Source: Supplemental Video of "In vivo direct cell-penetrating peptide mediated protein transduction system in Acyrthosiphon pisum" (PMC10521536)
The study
The authors fuse the yellow-green fluorescent protein mVenus to penetratin (PEN), a 16-residue peptide from the Antennapedia homeodomain. They inject the purified protein through the cauda into the hemolymph of adult unwinged viviparous Acyrthosiphon pisum females and test whether it enters the tissues of the mother and her embryos. mVenus without PEN, PBS-injected and non-injected aphids are the controls.

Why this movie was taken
The text cites it with the images of embryos from mVenus-PEN-injected aphids, which were observed 24 h after injection; that this movie has the same timing is likely but not stated. Green is the mVenus channel (excitation 470/40 nm, emission 535/50 nm, widefield fluorescence, exposures 500-1000 ms); uninjected aphids also show slight autofluorescence. A white arrowhead marks one spot in the main view. A greyish inset at lower right appears to be an enlargement of the marked area, though this is not stated. Frame interval, playback speed, scale, and whether the focus is changed are not given.

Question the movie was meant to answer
Is there fluorescent signal in the embryo after injection of the mother, and if so where, and does it change or move during the recording?

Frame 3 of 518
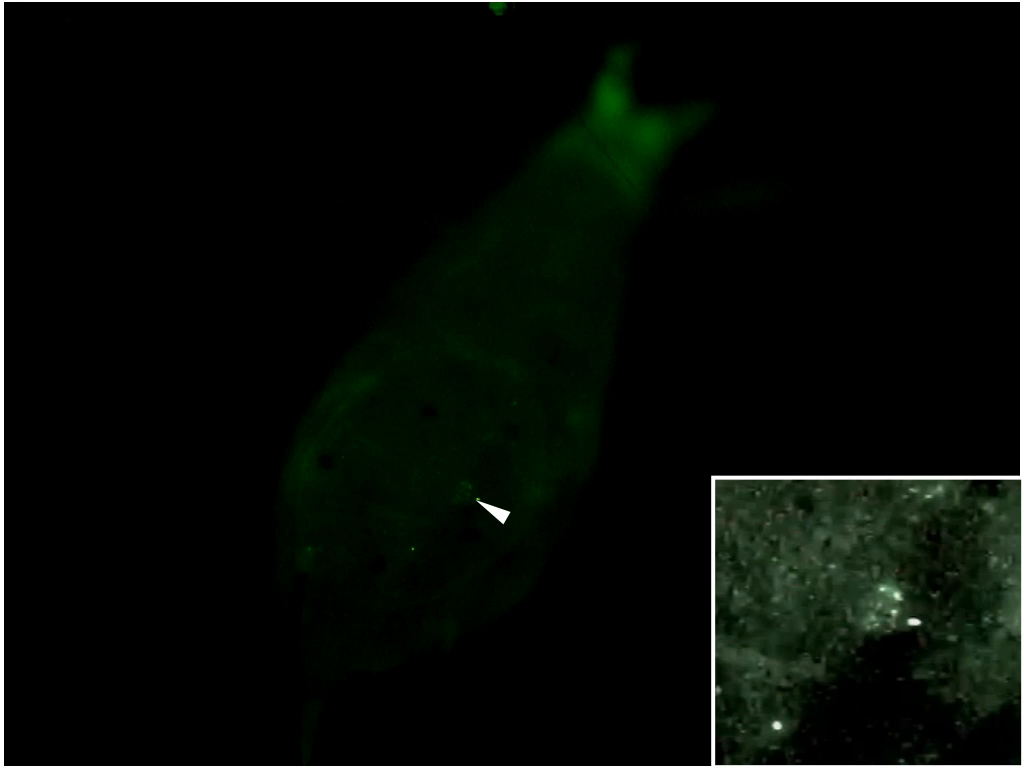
Viviparous pea aphid mothers carry embryos in ovarioles bathed by hemolymph, each embryo enclosed in a thin follicular epithelium that supports exchange with the mother. Older embryos already contain embryos of their own [PMC9329388], as well as bacteriocytes housing *Buchnera*. Protein injected into the hemolymph must cross these cell layers to reach an embryo. Penetratin, a basic peptide, might help: in cultured cells it enters by endocytosis or directly across the membrane [PMC5107916], and GFP fused to it stays largely in vesicles [PMC6472342]. The experiment asks whether mVenus-PEN makes this crossing.

Here the specimen looks more like a free whole aphid than a dissected embryo: the narrow end carries diverging antennal bases, and the broad abdomen bears a cauda-like point and, at its rear flank, a thin tube like a cornicle. A late embryo would be expected to hold its appendages folded. Small dark discs in the abdomen could be the eyes of embryos inside a mother, though pigment or muscle attachments would look similar. The head end is brightest, which could be cuticle autofluorescence as much as mVenus. Sharp puncta stand out in the abdomen: beside the arrowhead, fine grains cluster in a rounded patch about 4% of the body length across, next to one intense spot, with another bright spot farther away. These could be mVenus-PEN in endosomes, cells that took up protein, aggregates or autofluorescent granules. One frame cannot separate these, or show whether anything moves.

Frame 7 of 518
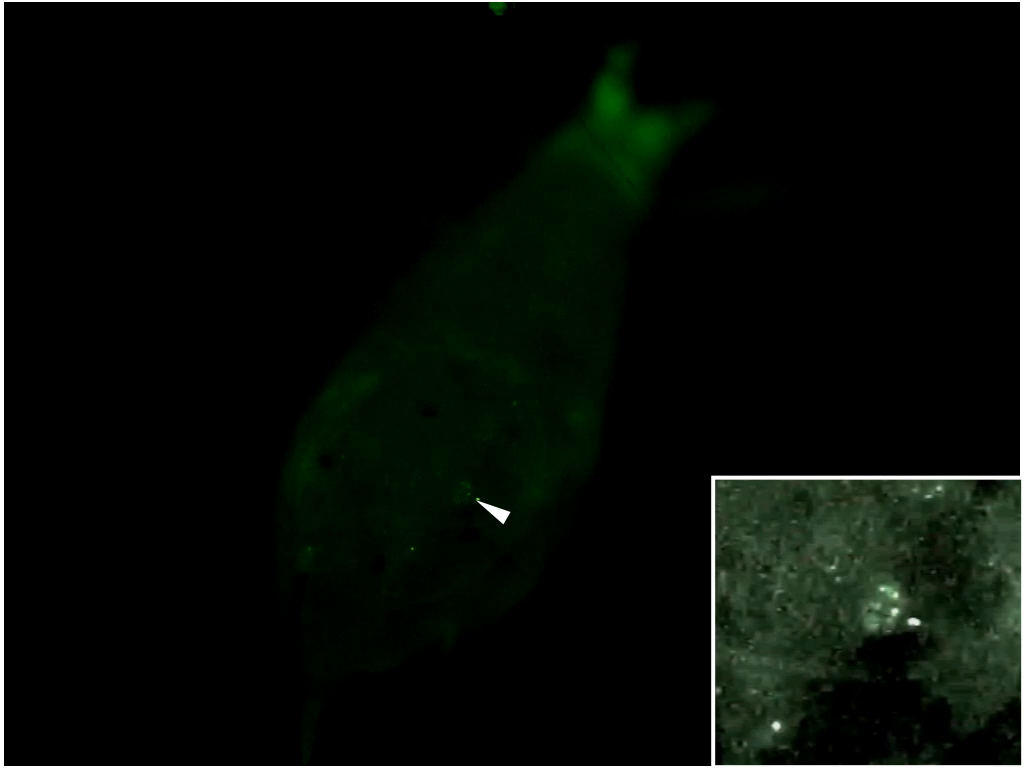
The puncta hold their places, so nothing has visibly entered, left or moved through the abdomen yet, but each recorded image is repeated for several frames and only two distinct images are compared here. The intense spot at the arrowhead, the granular patch beside it and the more distant bright spot appear in both, so they are probably real fluorescent structures. The second image is brighter over the whole body, so the slightly brighter grains do not show uptake. The fainter specks in the inset differ between the two and could be noise.

The patch now reads as several separate grains within a rounded area, some of them along its edge. That arrangement would fit one cell or a small cell group holding mVenus-PEN in endosomes or lysosomes, but autofluorescent granules or aggregates stuck to a surface would look similar. Staying put does not decide between these: vesicles can pause, and two images may be only a moment. Flowing hemolymph would be expected to carry free particles along, so these spots are probably attached or enclosed.

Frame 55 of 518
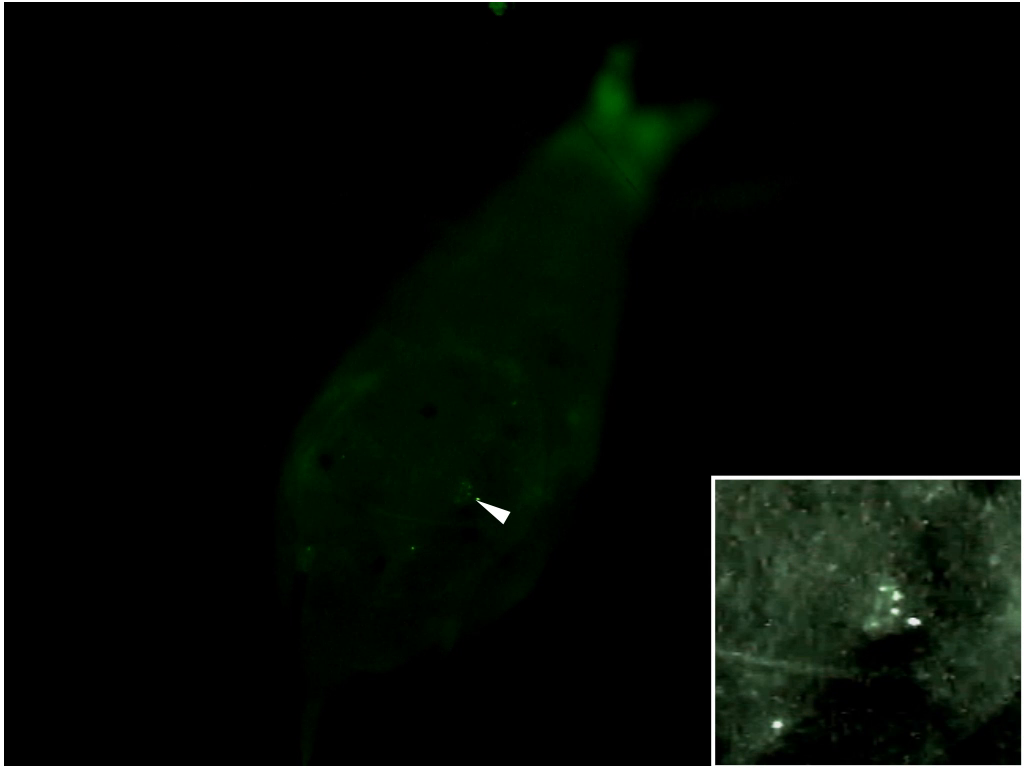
The mVenus-channel puncta stay where they were: the marked spot, the patch and the more distant bright spot keep the same spacing. No transport across the abdomen is visible, which continues to favour signal that is attached or enclosed, whether endosomal mVenus-PEN or autofluorescent granules. Inside the patch the signal is less steady. The grains on its headward edge fade while those on the side away from the marked spot brighten, and by the end of the interval this has reversed, with one bright grain back on the headward edge.

A thin, slightly curved strand crossing the abdomen between the patch and the distant spot also sharpens gradually, while some small spots headward of the patch fade. A strand that emerges in place, without growing from one end, is probably an existing structure, such as a trachea, muscle fibre or the edge of an embryo. Tissue movement or refocusing could bring it out, and so could the video settling after its blank first frame, because the marked spot strengthens over the same frames. The dimmer grains therefore need not mean loss of protein, and widefield light cannot place any of them inside embryonic cells.

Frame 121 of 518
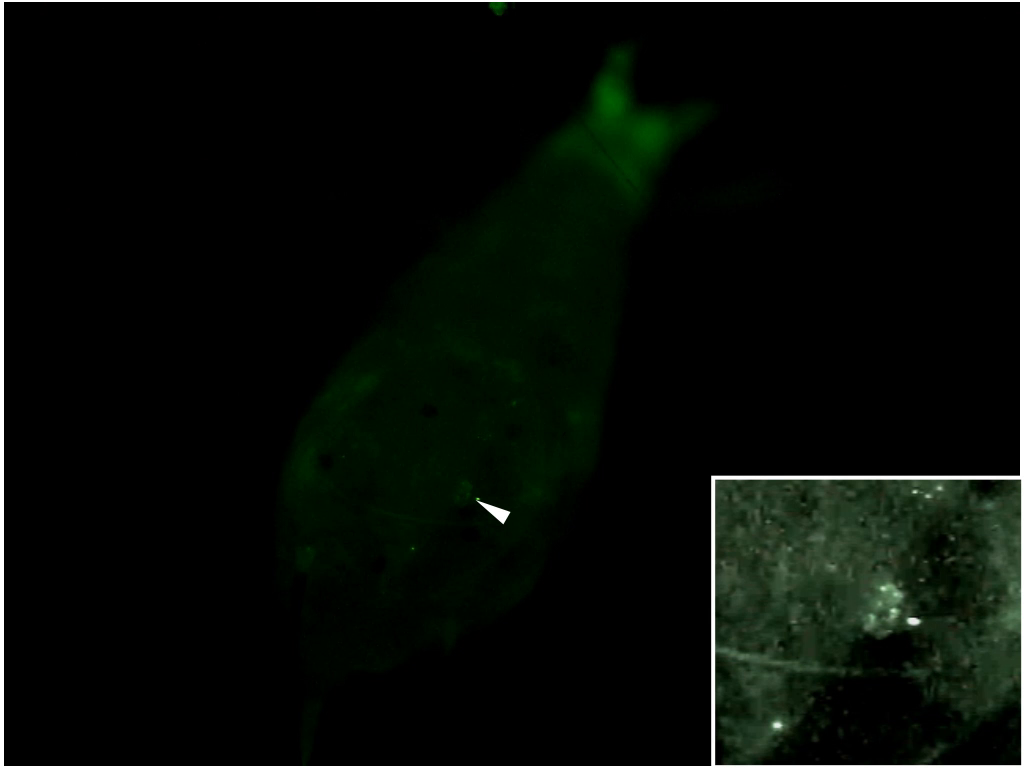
A bright grain probably moves inside the patch. Over roughly frames 80 to 103 the grain on the patch's headward edge strengthens steadily; then, from one recorded image to the next at 107, it drops to the level of its surroundings and a grain stands out on the side away from the marked spot, where there was none. That grain is gone again one image later, and finer grains spread across the rounded area. A small spot headward of the patch flashes in the same single image.

The body, the marked spot and the distant spot do not shift, so this is local. A granule carried between two positions would look like this; a brief tilt of a small piece of tissue, bringing different granules into focus, would too. The strand sharpens and can be followed farther, and a second group of grains headward of the patch strengthens and then varies, which may be slow depth change.

These groups would fit cells that concentrated mVenus-PEN in endosomes or lysosomes, but also cells with naturally autofluorescent granules. The marked spot and the distant spot show no transport.

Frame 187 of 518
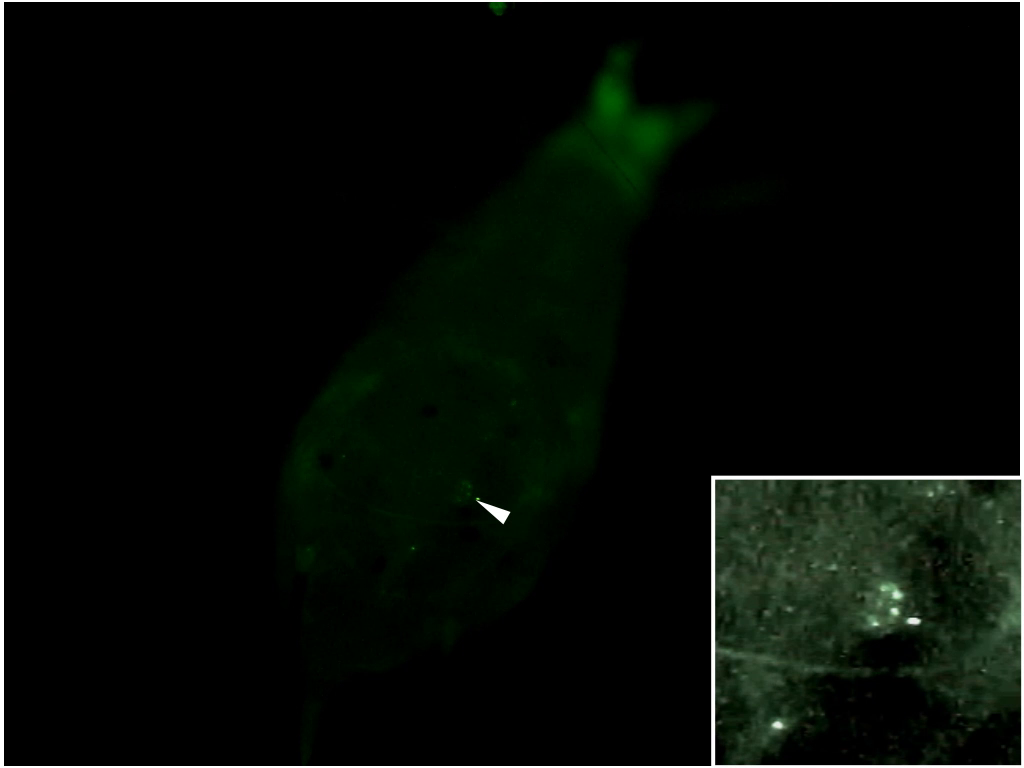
The grains beside the marked spot keep rearranging inside a bounded compartment, while the patch as a whole stays where it is. The grain on the headward edge brightens, dims at about 150, and brightens again by 163. At 167 to 171 it weakens while a grain again lights up on the side away from the marked spot, in the same place as at 107; at 175 the far grain is gone and the headward one is bright. None leaves the rounded outline, and the patch shows no steady gain or loss of signal.

The marked spot and the distant spot stay fixed and sharp, and the strand remains visible, only slightly fainter, so a change of focus across the whole view does not explain the alternation. One granule shuttling between two sites would, by diffusion or along the cytoskeleton, or by being pushed as the tissue around it moves. The small headward spot also reappears at 167 to 171, which gives some weight to local tissue movement. Such motion supports enclosure in a cell or small space, but autofluorescent granules can move too, so it does not identify mVenus-PEN.

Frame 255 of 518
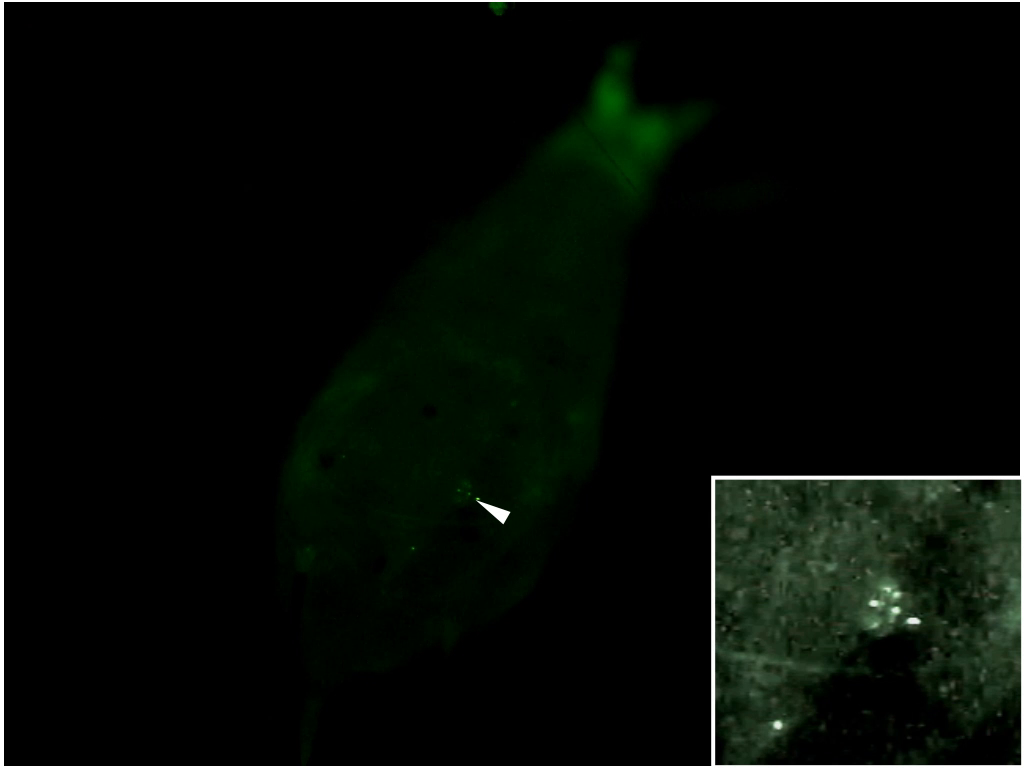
The patch's headward grain stays bright for a long stretch, as if a granule, or two together, had come to rest there. It strengthens to about 215 and, from about 200 to 240, a second grain sits on the tailward margin and the grains on the edge facing the marked spot draw out into a short row. The patch as a whole brightens by about a third, then falls back, and at 243 the headward grain drops out for one image. At 255 it weakens again as a strong grain appears on the side away from the marked spot, the position used at 107 and 167.

That repeat makes two preferred positions likely, with a granule passing from one to the other within a single recorded image. I cannot see its path. The marked and distant spots stay fixed and sharp. The strand fades, though, mostly in its part below the patch, so some local depth change probably contributes to the slower changes. Brownian jostling in a small space, cytoskeletal transport or tissue movement could all drive the exchange. Nothing spreads into neighbouring tissue, so release of mVenus-PEN from this compartment is not evident.

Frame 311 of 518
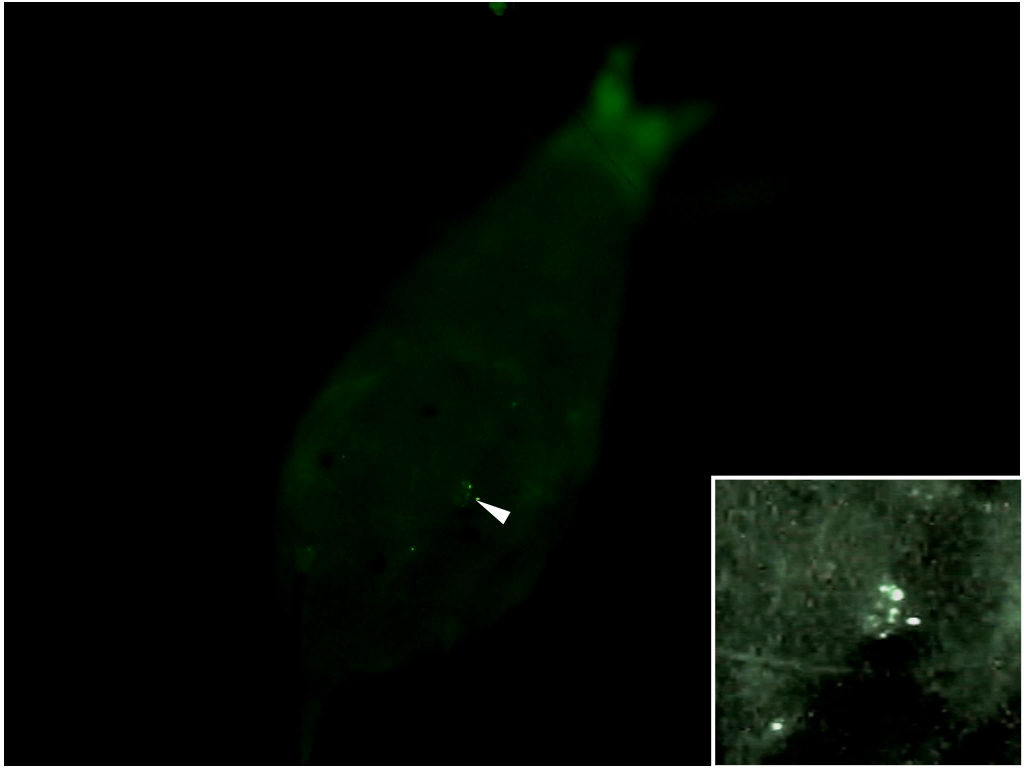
The patch's bright granule switches sides twice more and then settles. The grain on the side away from the marked spot disappears at 259 as the headward one recovers, returns at 267 to 271 while the headward one fades, and is gone at 275, when the headward grain is bright again. At these switches one site gains about as much light as the other loses, while the marked and distant spots do not change. A single granule exchanged between two sites would do this, although two granules coming into focus by turns as the tissue rocks remain possible.

After 275 the headward grain keeps its place and grows stronger, and a grain returns at the tailward margin and brightens along with the row facing the marked spot. The motion may have stopped because granules lodged against a boundary or stuck to one another. The patch as a whole brightens by about 30% over its surroundings, which the distant spot does not. Granules gathering from out-of-focus depths would explain that as well as local accumulation, so it is not evidence of added mVenus-PEN.

No signal spreads beyond the patch.

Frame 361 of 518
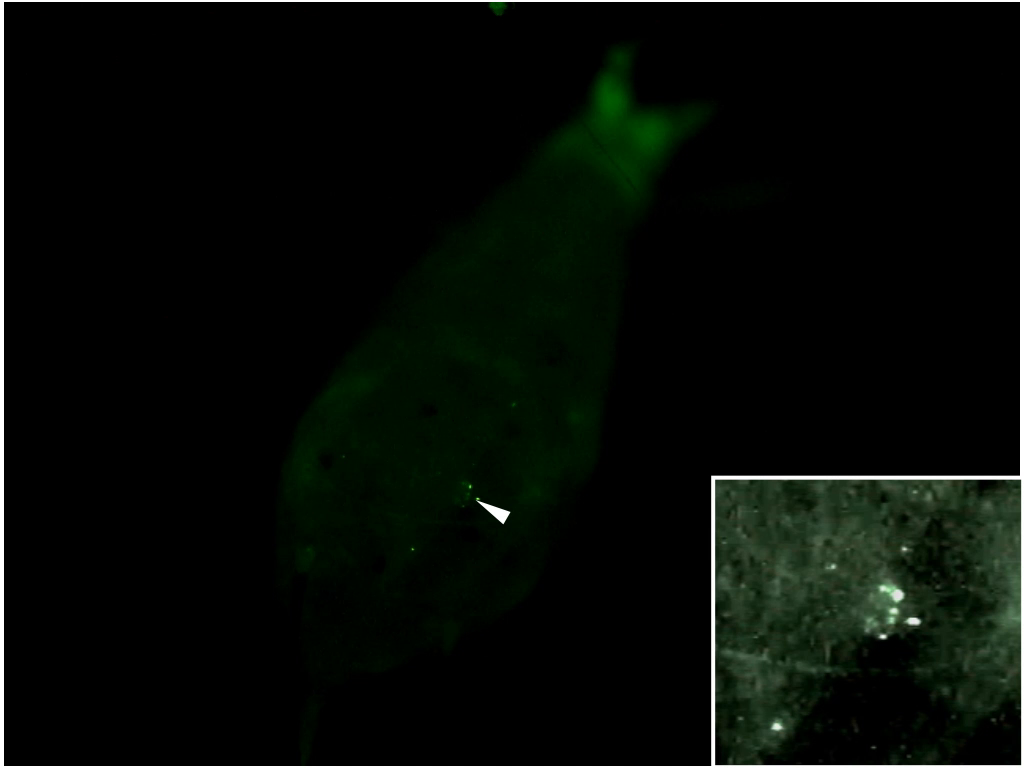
The granules in the patch stay lodged: the large grain on the headward edge, the row facing the marked spot and the grain on the tailward margin keep almost the same arrangement throughout, with no further switch to the opposite side. They continue to brighten slightly, and the patch gains a little more signal over its surroundings while the distant spot keeps the same total light. This longer hold strengthens the idea that they are stuck to a boundary or to each other.

Two small spots outside the patch, one headward and one beside it, brighten in place. The headward one lies where a spot flashed at 107, 167 to 171 and 227, so it is probably an existing structure now held in view and not a granule that escaped. The strand holds about the same strength, so a general change of depth is not obvious; a local one, lifting the patch and these two spots toward focus together, remains possible. Fresh uptake of mVenus-PEN would also brighten fixed places, but nothing here separates it from that. Whether the granules hold mVenus-PEN remains unresolved.

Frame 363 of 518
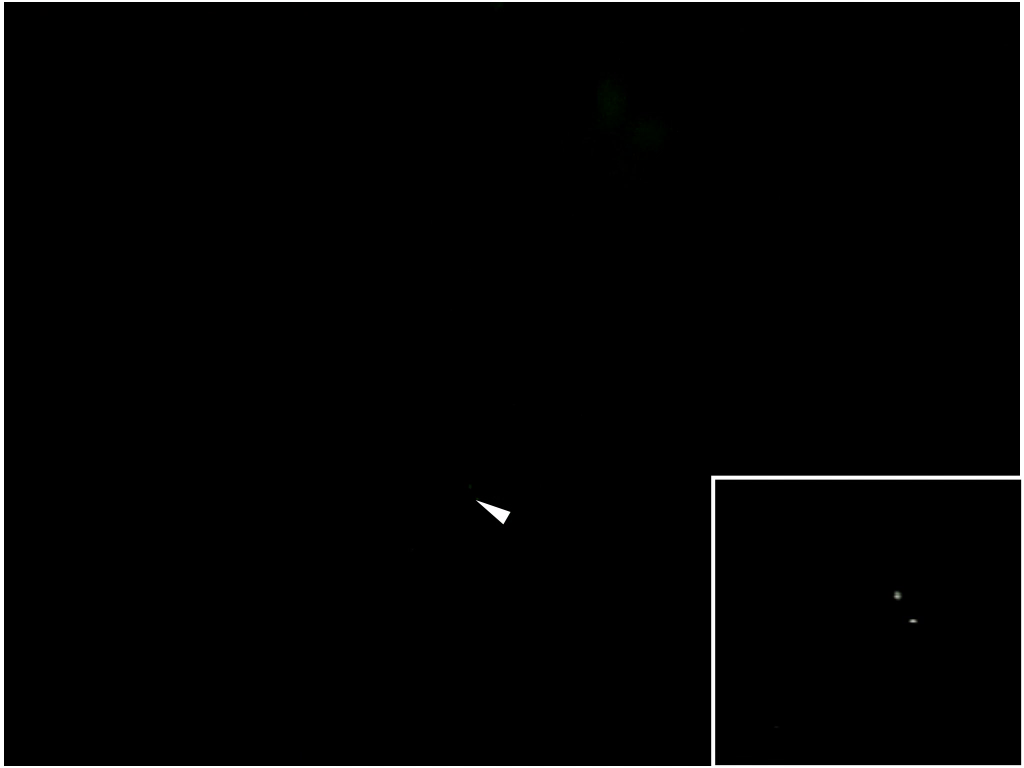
The aphid tissue has probably not lost its fluorescent protein here. The granules, the diffuse body glow and the head all dim from one recorded image to the next, and the dim image lasts as long as an ordinary one. Bleaching or leakage would be gradual and would not strike head and abdomen alike, so lower excitation, a shorter exposure or a display change is more likely, for example the lamp going off at the end of the series.

The dimming does rank the sources. The large grain on the patch's headward edge and the marked spot remain visible in place, at nearly equal strength, while the distant spot is barely detectable and the smaller grains vanish. These two therefore hold the most concentrated signal nearby, whether mVenus-PEN packed in vesicles, aggregates or autofluorescent material. The large grain now looks smaller and slightly lobed, so its size in the enlarged view was partly saturation, and two touching granules become more plausible than one fused vesicle. Brightness alone still does not identify mVenus-PEN.

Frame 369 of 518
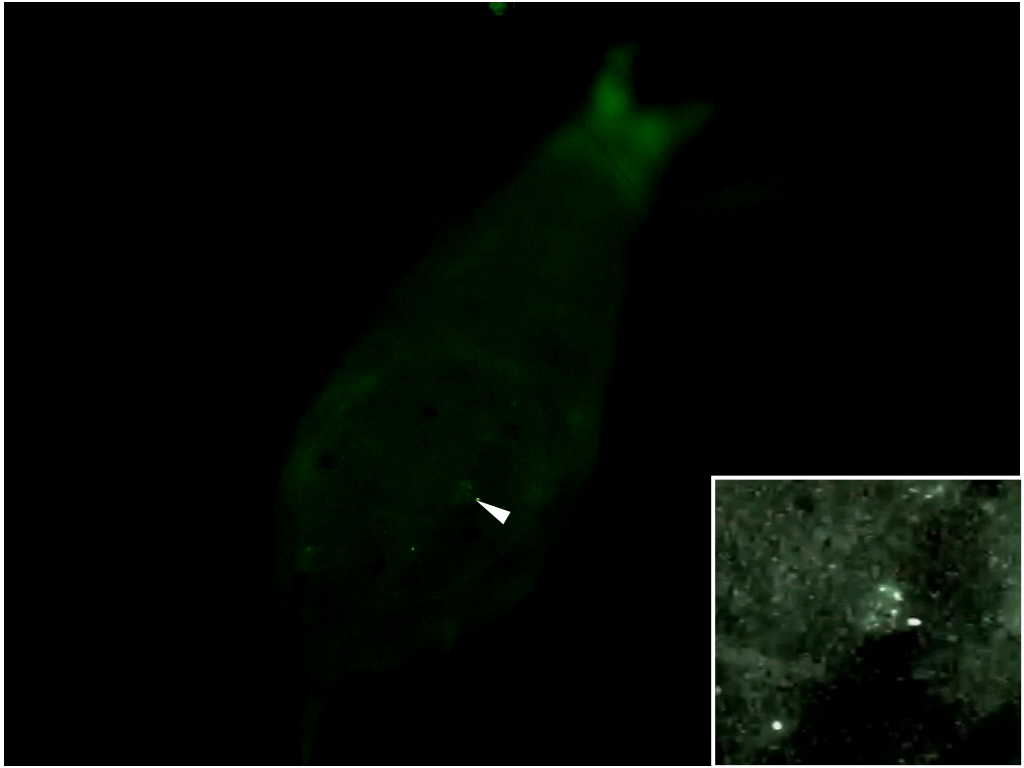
The aphid is back exactly as it was at frame 3, so the sequence is being replayed and no new tissue behaviour has begun. After complete darkness the head, body glow, strand, puncta and patch return with the opening image's pattern, down to its noise specks.

This also settles what happened to the granules. The large grain on the headward edge, lodged there before the blackout, is replaced by the smaller grains of the opening along that edge and the side facing the marked spot. That is a jump back in time, not stuck granules coming loose or a cluster breaking up. The last real state of the tissue in this movie is therefore the one before the blackout, with the brightest granules gathered on the headward edge and the tailward margin. Whether the patch's contents are mVenus-PEN remains open.

